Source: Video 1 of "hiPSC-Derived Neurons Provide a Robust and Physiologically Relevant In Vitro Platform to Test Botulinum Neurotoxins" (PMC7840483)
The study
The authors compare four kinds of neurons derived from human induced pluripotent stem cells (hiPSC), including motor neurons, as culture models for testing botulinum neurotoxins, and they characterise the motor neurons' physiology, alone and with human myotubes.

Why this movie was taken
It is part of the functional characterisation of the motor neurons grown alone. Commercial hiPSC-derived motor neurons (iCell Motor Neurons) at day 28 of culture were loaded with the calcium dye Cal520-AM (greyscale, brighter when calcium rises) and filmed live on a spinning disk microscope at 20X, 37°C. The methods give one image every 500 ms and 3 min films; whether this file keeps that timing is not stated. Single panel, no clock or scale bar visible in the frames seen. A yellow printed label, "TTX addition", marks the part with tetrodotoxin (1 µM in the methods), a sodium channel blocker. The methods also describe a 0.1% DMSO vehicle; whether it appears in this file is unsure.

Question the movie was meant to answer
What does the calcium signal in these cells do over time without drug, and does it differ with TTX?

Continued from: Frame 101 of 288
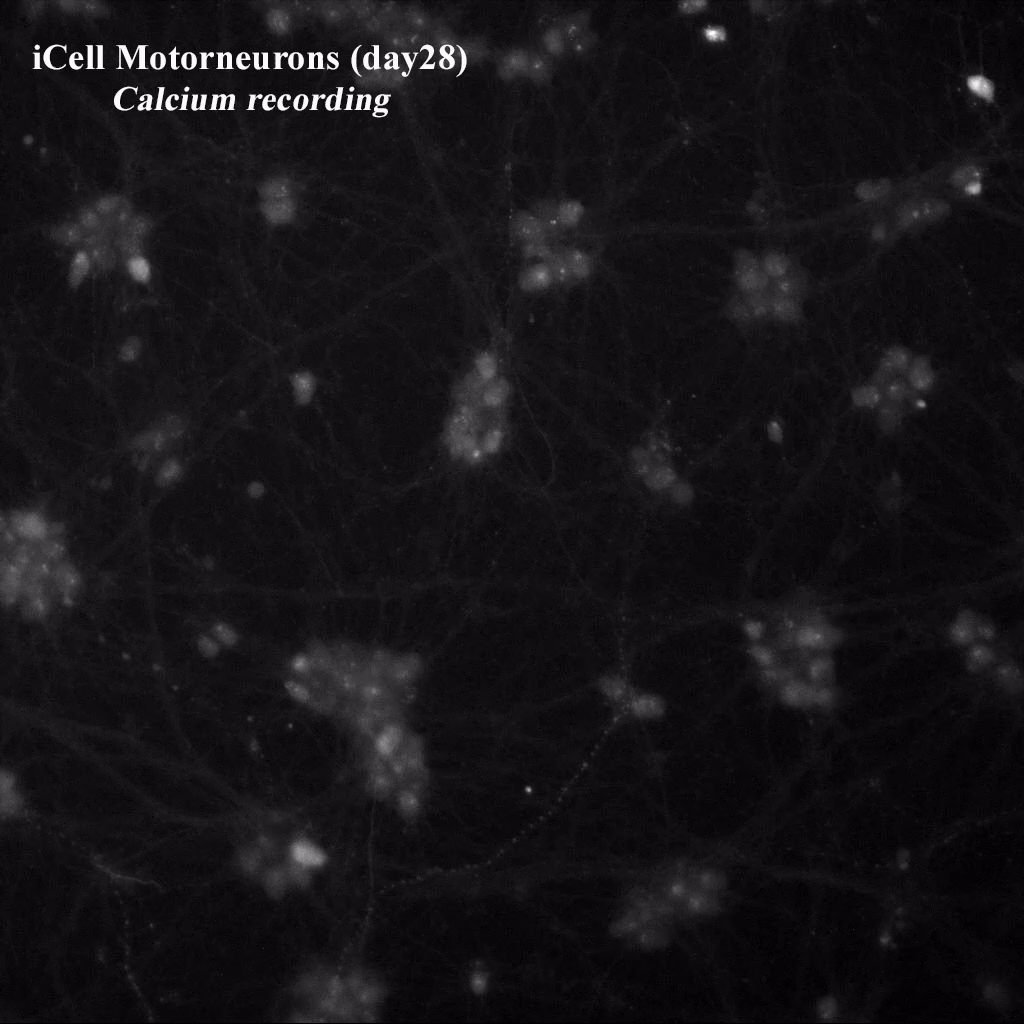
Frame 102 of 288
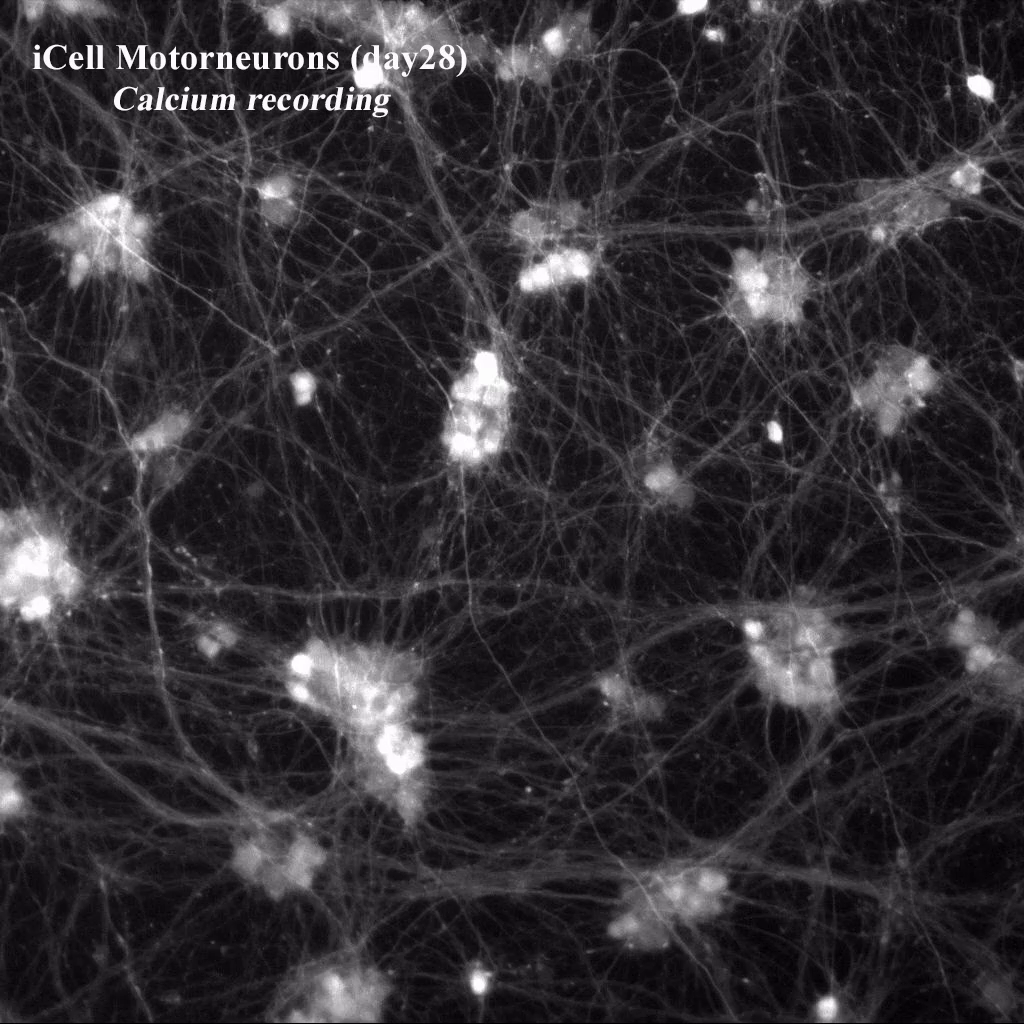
The motor neuron network fires a second synchronised burst. Within one frame, calcium rises in most clusters and in the axon bundles and fine neurites joining them, ending the quiet phase. With no tetrodotoxin label shown, this supports my idea that the pause is part of the culture's own rhythm: recovery from depression, then spontaneous firing that probably recruits the whole network through recurrent excitation. The bursts lie 64 frames apart, though two events cannot establish a regular period.

Participation is uneven. Somata saturate in the central cluster and along one side of the cluster above it, while that cluster's other half rises less. The strongly lit cells may fire more spikes or have more calcium channels. The bright soma in the cluster below the large one and the isolated round cell gain no more than the haze around them, so they seem to take little part, and an exposure change fits poorly because it would brighten them in proportion. The long beaded axon no longer stands out, probably because brighter neurites surround it.

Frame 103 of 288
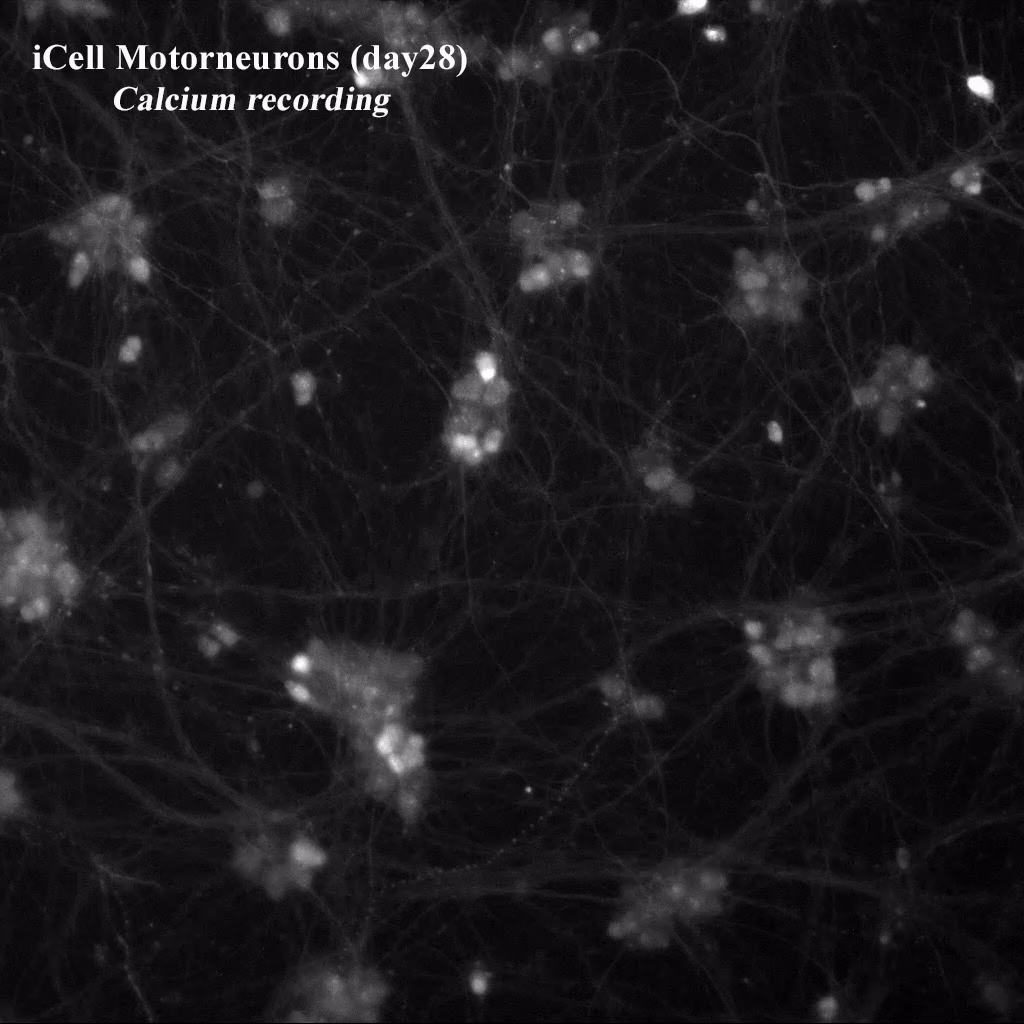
The second network burst ends as abruptly as the first: one frame after the peak, calcium has fallen in every large cluster and most steeply in the neurites, whose small volume lets pumps and exchangers empty them faster than somata. Firing has probably stopped together, through synaptic depression and after-hyperpolarisation. The large cluster's two edge somata and lower lobe, and the tip of the central cluster, stay brightest, as after the first burst, so slow clearance or a large load seems to be a property of those cells.

A few small somata do the opposite. The isolated pair, which gained little at the peak, now more than doubles its resting signal, as it did one frame after the first burst. Some small somata in the bundle near the field's edge and one near the upper margin also rise now. Delayed excitation, or rebound after inhibition, could make these cells follow the network. The bright soma below the large cluster and the long beaded axon are simply back near their pre-burst levels as the haze clears.

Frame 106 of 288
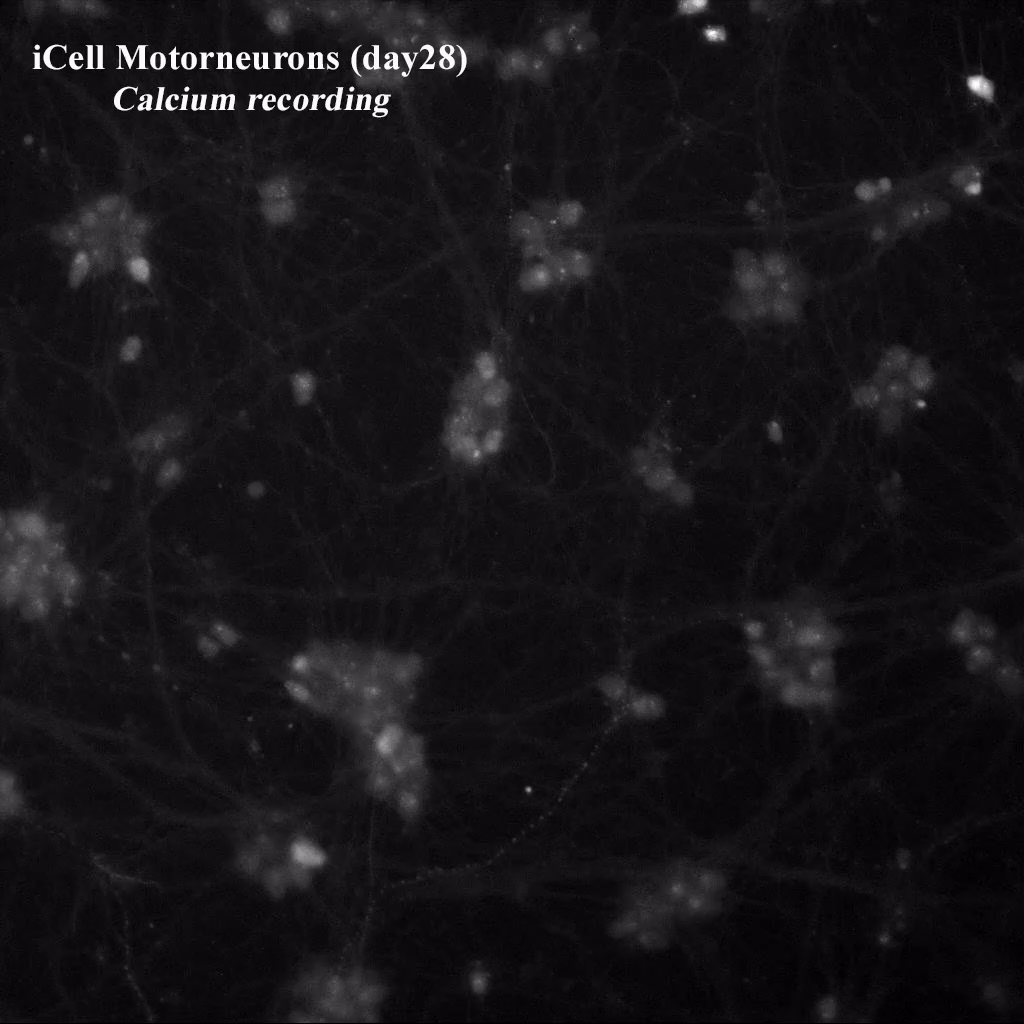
The motor neurons are clearing the calcium left by the second burst, and the recovery follows the first closely. Axon bundles lose most of their remaining signal in the first frame, while the brightest somata, at the large cluster's edge and lower lobe and at the tip of the central cluster, step down over all three. That repeat supports slow clearance of a large calcium load in these cells.

The isolated pair again stays bright for about two frames and then falls, with much the same decay as when it fired alone before the first burst, so the same pumps and exchangers are probably clearing a similar load. Because this late activity has now followed both bursts, the pair may be linked to the network and fire after it, perhaps by rebound from inhibition or delayed excitation. Two repeats could still be chance, and the pair also fired alone earlier. The bright soma below the large cluster and the long beaded axon stay at their pre-burst levels and show no late activity of their own.

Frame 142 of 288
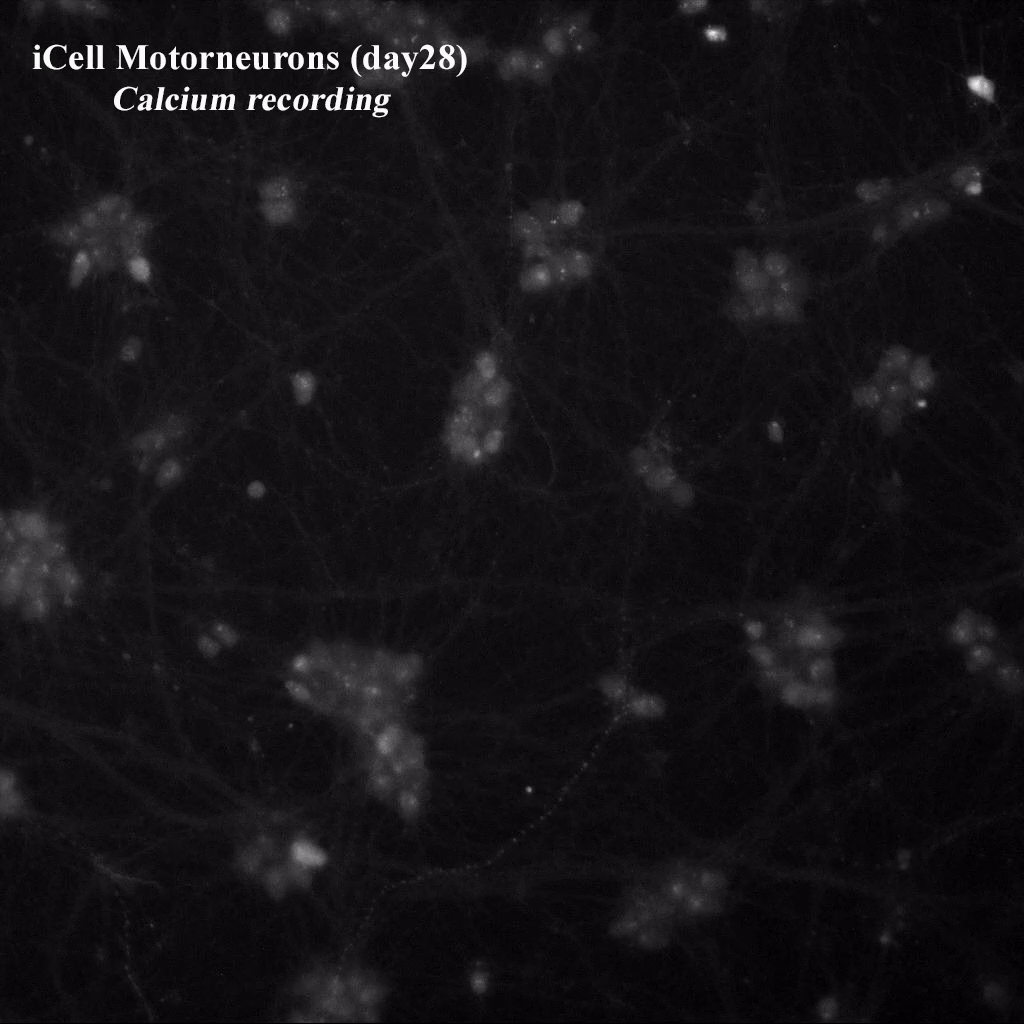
The motor neuron network is back in its quiet phase: the large clusters hold near-resting calcium with no tetrodotoxin label, much as they did after the first burst. That repeat supports a burst-and-pause rhythm, probably set by recovery from synaptic depression and after-hyperpolarisation.

The isolated pair below the upper cluster finishes its decay, then fires again at frame 123, peaks at 124 and is dim by 129, while every cluster stays quiet. The pair can therefore generate transients without a burst, probably from intrinsic spiking or store release, though bursts may also trigger it. At frame 119 the group of small scattered somata that lit together at frames 35 and 42 gives a weaker shared blip, so that link is stable.

An isolated round cell fires near the end: its signal rises by about three quarters within two frames, at 139 and 140, and is already falling by 142. So fast a rise suggests a short spike train rather than leak or failing clearance. The smooth neurite below the large cluster slowly loses its raised calcium.

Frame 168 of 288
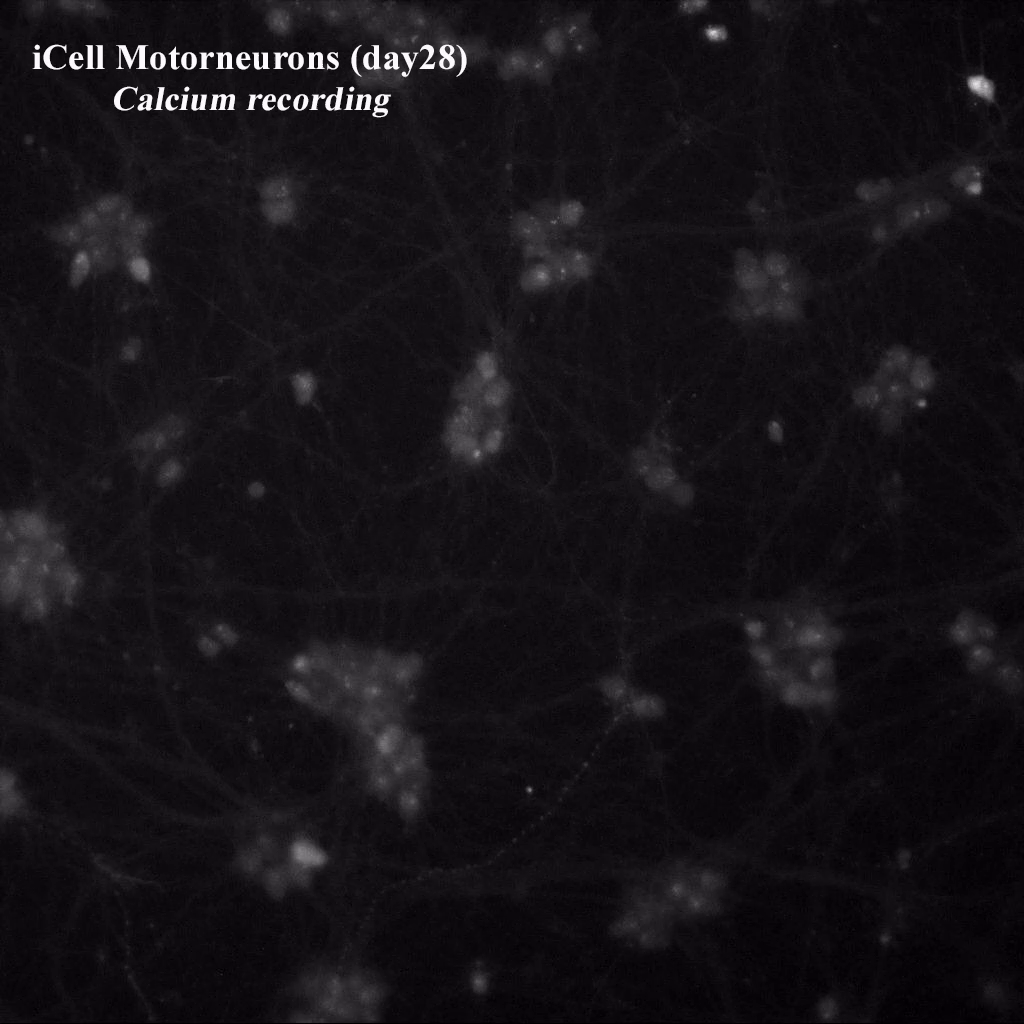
The motor neuron network stays in its quiet phase, with the large clusters near resting calcium and no tetrodotoxin label. The pause now reaches 66 frames after the second burst, slightly longer than the 64 between the first two, and no somata carry the slowly clearing calcium that a very recent burst would leave. The network therefore seems not to run on a strict clock. More likely, recovery from synaptic depression makes a burst possible, and chance spontaneous firing then triggers it.

Such firing continues in single cells. The isolated round cell fires a second, separate transient: its signal nearly doubles at frame 145 and returns to baseline by about 151. Thin neurites on both sides of it brighten with it, which fits spikes spreading through the cell better than release confined to stores in the soma. A soma low in the field fires at 147, and at 156 the group of small scattered somata blips together again. None of this recruits the clusters, so a few firing cells are evidently not enough to start a burst.

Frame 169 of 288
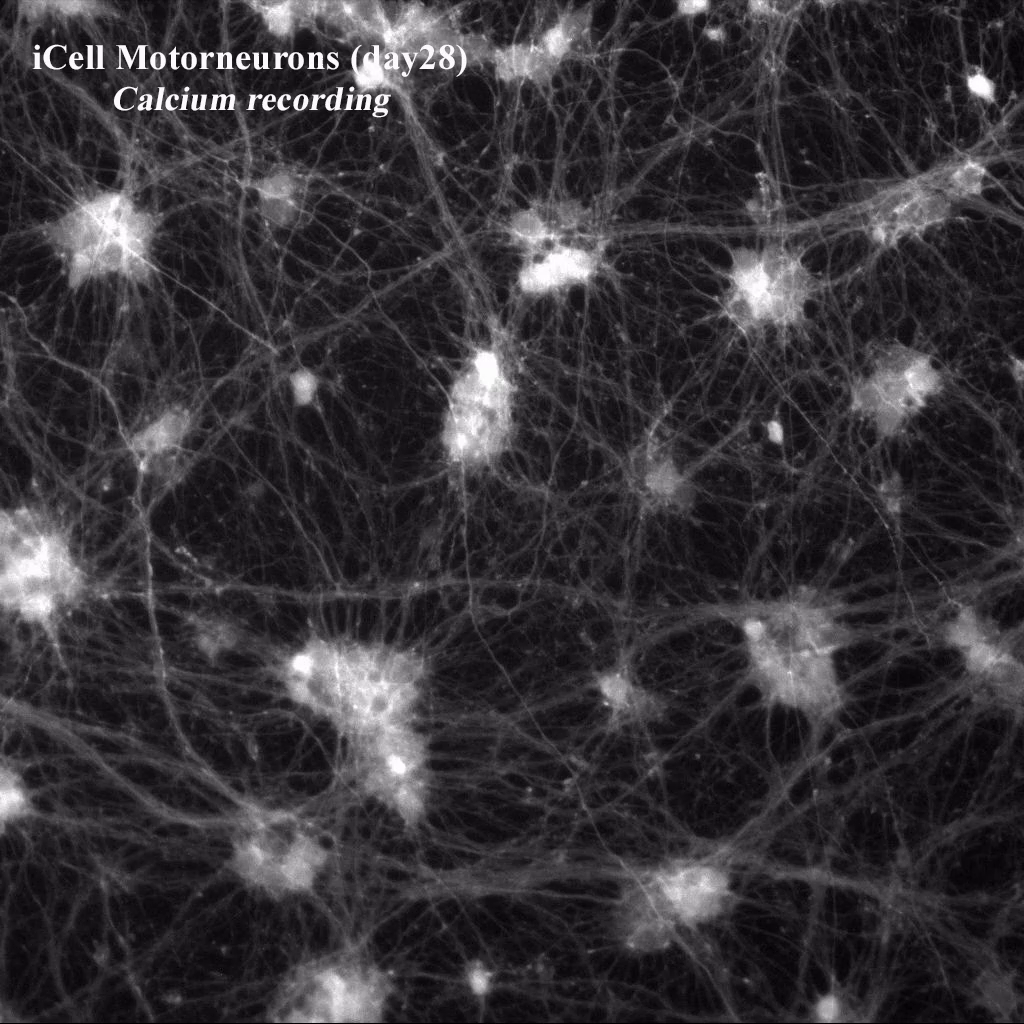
The motor neuron network fires a third synchronised burst: within one frame, calcium rises from rest in nearly every cluster and along the axon bundles and single long axons joining them, still without a tetrodotoxin label. It comes 67 frames after the second burst, against 64 before, so I dismissed a regular rhythm too readily at frame 168. Near-equal pauses suggest that a fairly reproducible recovery, probably of synaptic vesicle supply and after-hyperpolarisation, sets the timing, with chance firing adding small jitter.

The pattern also repeats. The tip of the central cluster and the lower half of the cluster above saturate again, while that cluster's upper half rises less, so the differences probably reflect stable wiring or excitability.

The bright soma below the large cluster, the isolated round cell and the isolated pair again gain little beyond the haze of the neurites around them. These cells do not lose calcium at the peak; they seem to lie outside the burst, or to join it late.

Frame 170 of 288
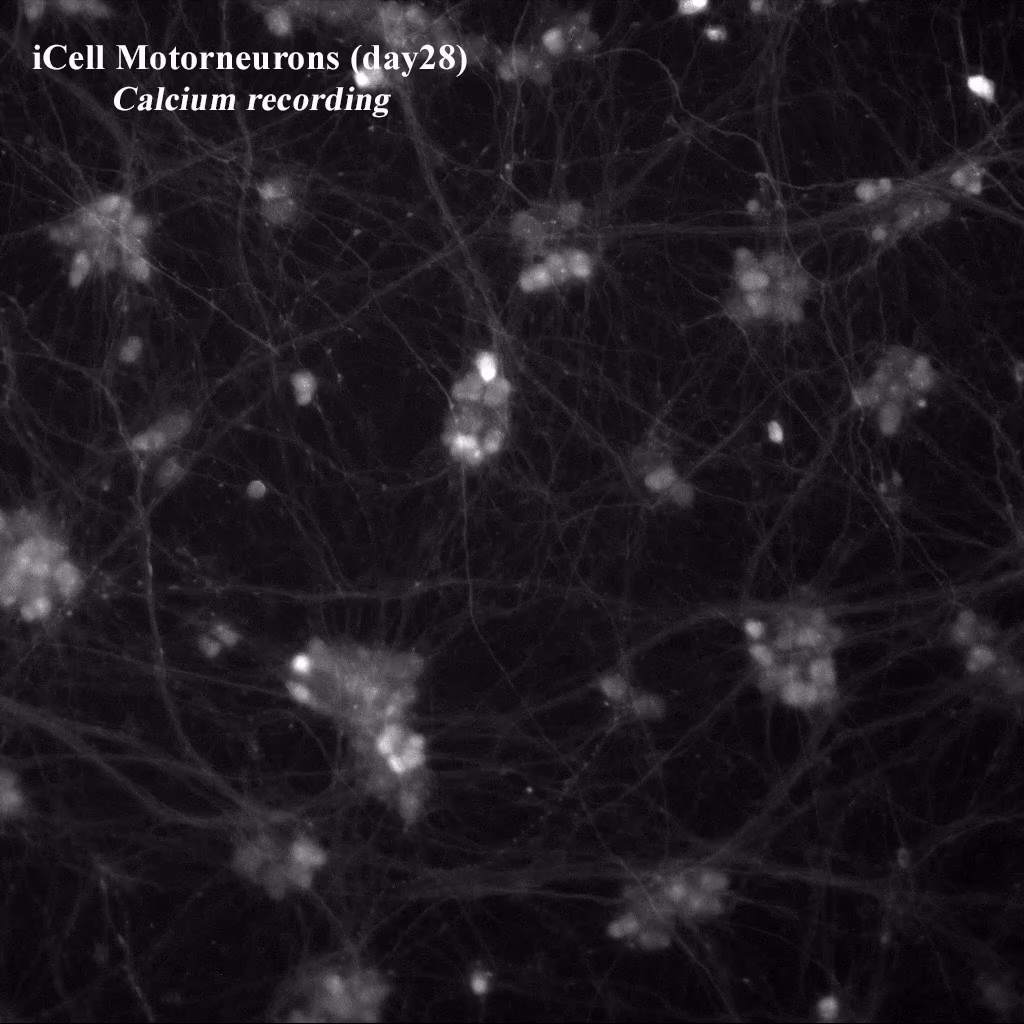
The third network burst is ending just as the first two did: calcium falls across the large clusters within one frame of the peak, and most steeply in the axon bundles and fine neurites. A stop this reproducible points to something built into each burst, probably synaptic depression and spike after-hyperpolarisation, while the thin neurites clear calcium faster than somata. The tip of the central cluster and the edge and lower-lobe somata of the large cluster again stay brightest, supporting larger loads or slower clearance in those cells. Single long axons, including the one leaving the central cluster, dim but remain traceable.

Several small cells are still rising. The isolated round cell reaches about twice its resting signal, the isolated pair continues upward, and somata near the field's edge and low in the field also peak now. The low soma peaked with the clusters in the first two bursts, so the peak frame this time may have caught an earlier moment of the burst. For the pair, which has lagged each burst, and perhaps the round cell, late recruitment by synaptic input is more likely than inhibition followed by rebound.

